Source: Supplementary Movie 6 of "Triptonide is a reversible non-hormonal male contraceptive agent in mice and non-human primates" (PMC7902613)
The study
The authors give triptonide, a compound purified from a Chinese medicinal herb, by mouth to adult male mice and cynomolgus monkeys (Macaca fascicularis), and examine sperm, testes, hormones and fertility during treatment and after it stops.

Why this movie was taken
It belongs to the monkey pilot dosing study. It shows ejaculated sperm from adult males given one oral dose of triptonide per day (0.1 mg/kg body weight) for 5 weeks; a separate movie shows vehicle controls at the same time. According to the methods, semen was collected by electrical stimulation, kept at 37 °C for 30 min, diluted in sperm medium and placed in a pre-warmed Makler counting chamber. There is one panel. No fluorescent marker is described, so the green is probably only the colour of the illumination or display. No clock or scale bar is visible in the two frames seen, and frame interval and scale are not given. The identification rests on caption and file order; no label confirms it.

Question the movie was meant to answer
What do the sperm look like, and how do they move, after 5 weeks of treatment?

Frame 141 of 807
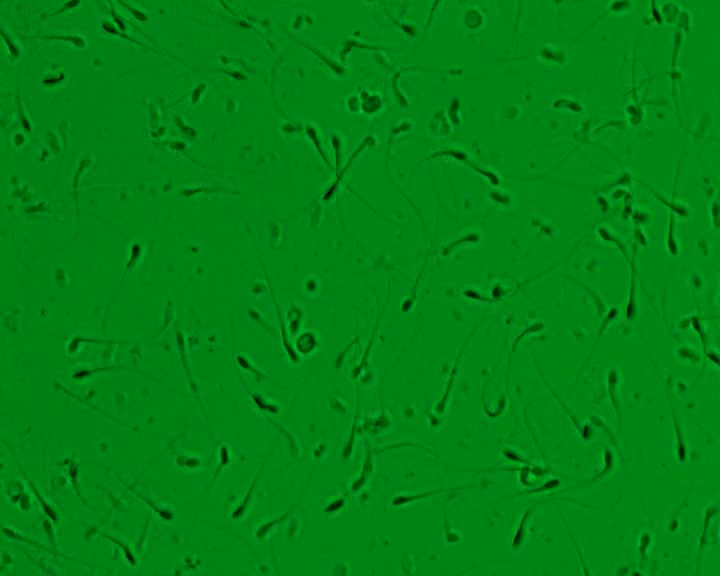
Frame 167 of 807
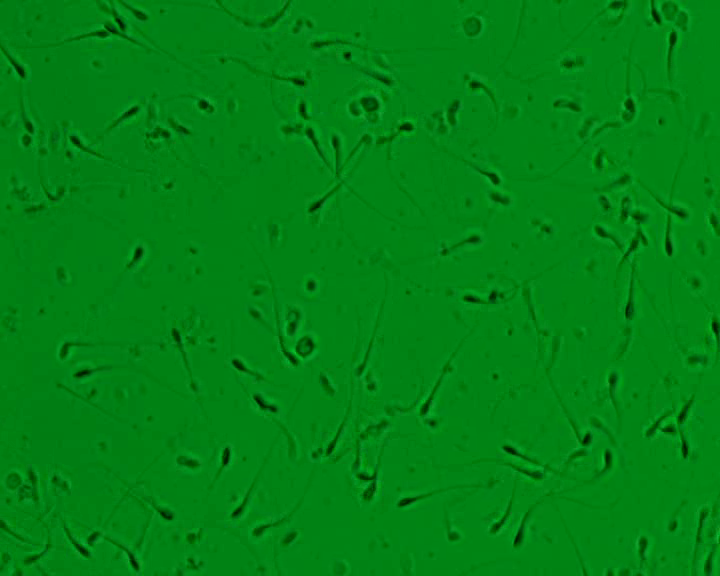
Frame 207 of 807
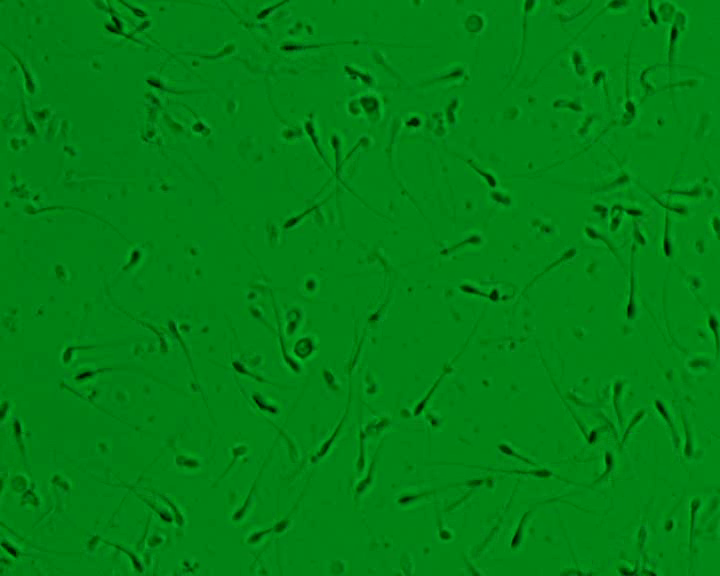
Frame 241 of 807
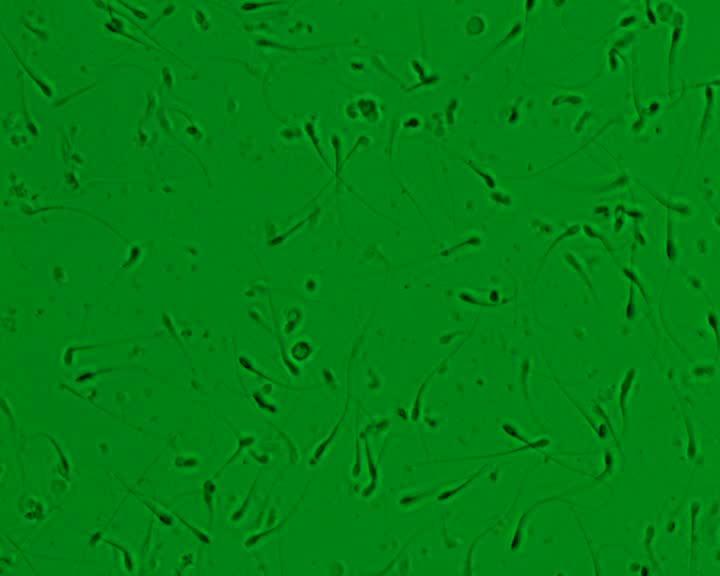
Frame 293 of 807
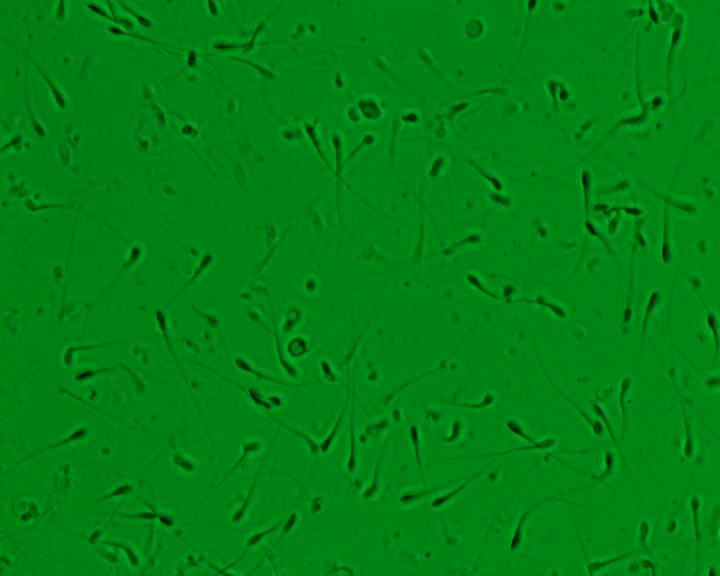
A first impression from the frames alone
A curved sperm pivots slowly and in one direction around a fixed dark body, by roughly 130 degrees. The notes say this cell bends and straightens without travelling. Read in order, the sheets suggest a net rotation. Its free end points left at frames 162-231, up and left at 345-397, nearly straight up at 484-501, and up and right by 622-668, while the dark body keeps its place. The change looks progressive, without reversals larger than small wobbles. A dead cell in still fluid should only jitter, so a steady one-way turn suggests a weak asymmetric beat working against a point tether at the head or neck. The cell would then hold live axonemal drive although it scores as non-travelling. The main weakness is that the free end looks like a head up to about frame 461 and like a thin tail afterwards, so a partner may have left and a second cell may supply the later angles.

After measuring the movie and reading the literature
Beating sperm, held near its tail, slowly turns
In semen from a drug-treated monkey, one sperm that seems to be snagged by its tail on another sperm keeps beating without travelling, and its free head swings about 130 degrees clockwise.

What could not be tested comes first. No inhibitor, flagellar waveform or matched 5-week control is available here, so neither the source of the torque nor any link to the drug is tested. The claim concerns one cell in one movie.

The first reader saw a curved cell turning about 130 degrees around a dark body and worried that two cells had been confused. They had not. One sperm can be followed through the whole file, and the visitor near frame 461 crosses it and swims off. Between frames 139 and 669 the head's bearing about the dark body falls by 129 degrees, clockwise on screen. The turn is not steady: 18 of 25 short blocks advance and 7 do not, and the rate varies about six-fold. One neighbouring stuck sperm turns about 5 degrees over the movie; a wider control on 160 objects was too noisy to use.

The geometry differs from the description. The free end is the head, so the hold is on the tail side. The dark body is the head of a second sperm. In the opening frames the two cells lie side by side with crossing tails, and by frame 139 the partner's head has become the compact dark shape. The turn was already under way then, and the partner later shifts about 15 pixels.

The held cell is beating. Its midpiece bends and straightens from one decoded frame to the next, and its head moves 3.4-4.6 pixels per step, against about 0.5 for neighbour and debris and up to 1.1 for the partner. It turns at the same mean rate, about 25 degrees per 100 frames, in windows with and without touching swimmers, though these windows were chosen by eye and the fastest phase starts with a contact. The best reading is an active, lopsided beat in a snagged sperm. Beating and net turn are seen; that one drives the other is inferred. Unwinding of tangled tails remains a rival. Late in the movie the turn nearly stalls and the head fades from focus.

I found no resolved case in four other monkey movies, a weak test because the treated 8-week sample barely moves and the others are crowded or compressed.

The source passages, Fig. 2 and Supplementary Fig. 4 score deformity and forward motility and do not describe such cells. Tethered sperm are known to rotate: mouse sperm spin around attachment points and attach to one another, and head-tethered human sperm turn at a varying rate set by their beat. What is left as new is only the tail-side hold, in one monkey sperm.

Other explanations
1. Passive pushing by passing swimmers as the main cause (about 8%). For: the fast phase begins with a contact at about 341-377. Against: mean rate is the same in contact-free windows. Limit: windows were chosen by eye; the automatic contact measure failed, so brief or out-of-focus contacts may be missed.
2. Elastic unwinding or slipping of two entangled tails, with beating present but not steering (about 15%; may contribute). For: the pair's geometry changes over frames 1-139, head-to-body distance grows from about 23 to 40 px between frames 145 and 265, and the rate falls late. Against: the turn continues at roughly constant length after frame 361. Not separately testable here.
3. Flow, drift or stage rotation (about 1%). Against: the neighbour turns 5 deg and global drift is at most about 4 px. The field-wide control on 160 objects was too noisy to use.
4. Swap between two cells at about frame 461 (about 1%). Against: continuous tracking.
5. Tilt out of the focal plane contributes after about 645, when the head fades, but does not account for the earlier sweep of an in-focus head.

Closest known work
Nearest: PMC4354980 (passages opened): mouse sperm loosely attached to surfaces or to other sperm; many head-tethered cells 'spin' around the attachment site. Same: spinning, and sperm-sperm attachment. Differs: mouse, attachment at the head.
PMC5680276 (passages opened): human sperm tethered by the head rotate at 0-0.5 Hz with a slowly varying rate set by a second harmonic of the beat. Same: turning around a hold at an uneven rate. Differs: head tether to glass, human, high-speed waveform.
PMC8159377 (abstract opening only): tethered mouse sperm, energetics. PMC12056559 (abstract opening only): simulated filament pinned at one end on motors can rotate in one direction; an analogy.
Left as new: only the geometry (tail side held, head free) and the species, in one cell; few searches were made for tail-held sperm.

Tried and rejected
Cell swap at about 461 rejected. Contacts as sole cause rejected on eye-chosen windows. Drift rejected. No beat frequency claimed: spectral peaks (0.03-0.10 cycles/frame) may be aliased. A field-wide orientation control on 160 stuck objects was unusable (median net turn 20 deg, 90th percentile 102, maximum 299, probably orientation flips); taken at face value it would not set this cell apart, and only the visually checked neighbour is used (a check returned nothing). A second anchored droplet-bearing cell near (198,158) also shifts, but swimmers cross it and it was not scored. The automatic contact measure was dominated by the cell's own beat.

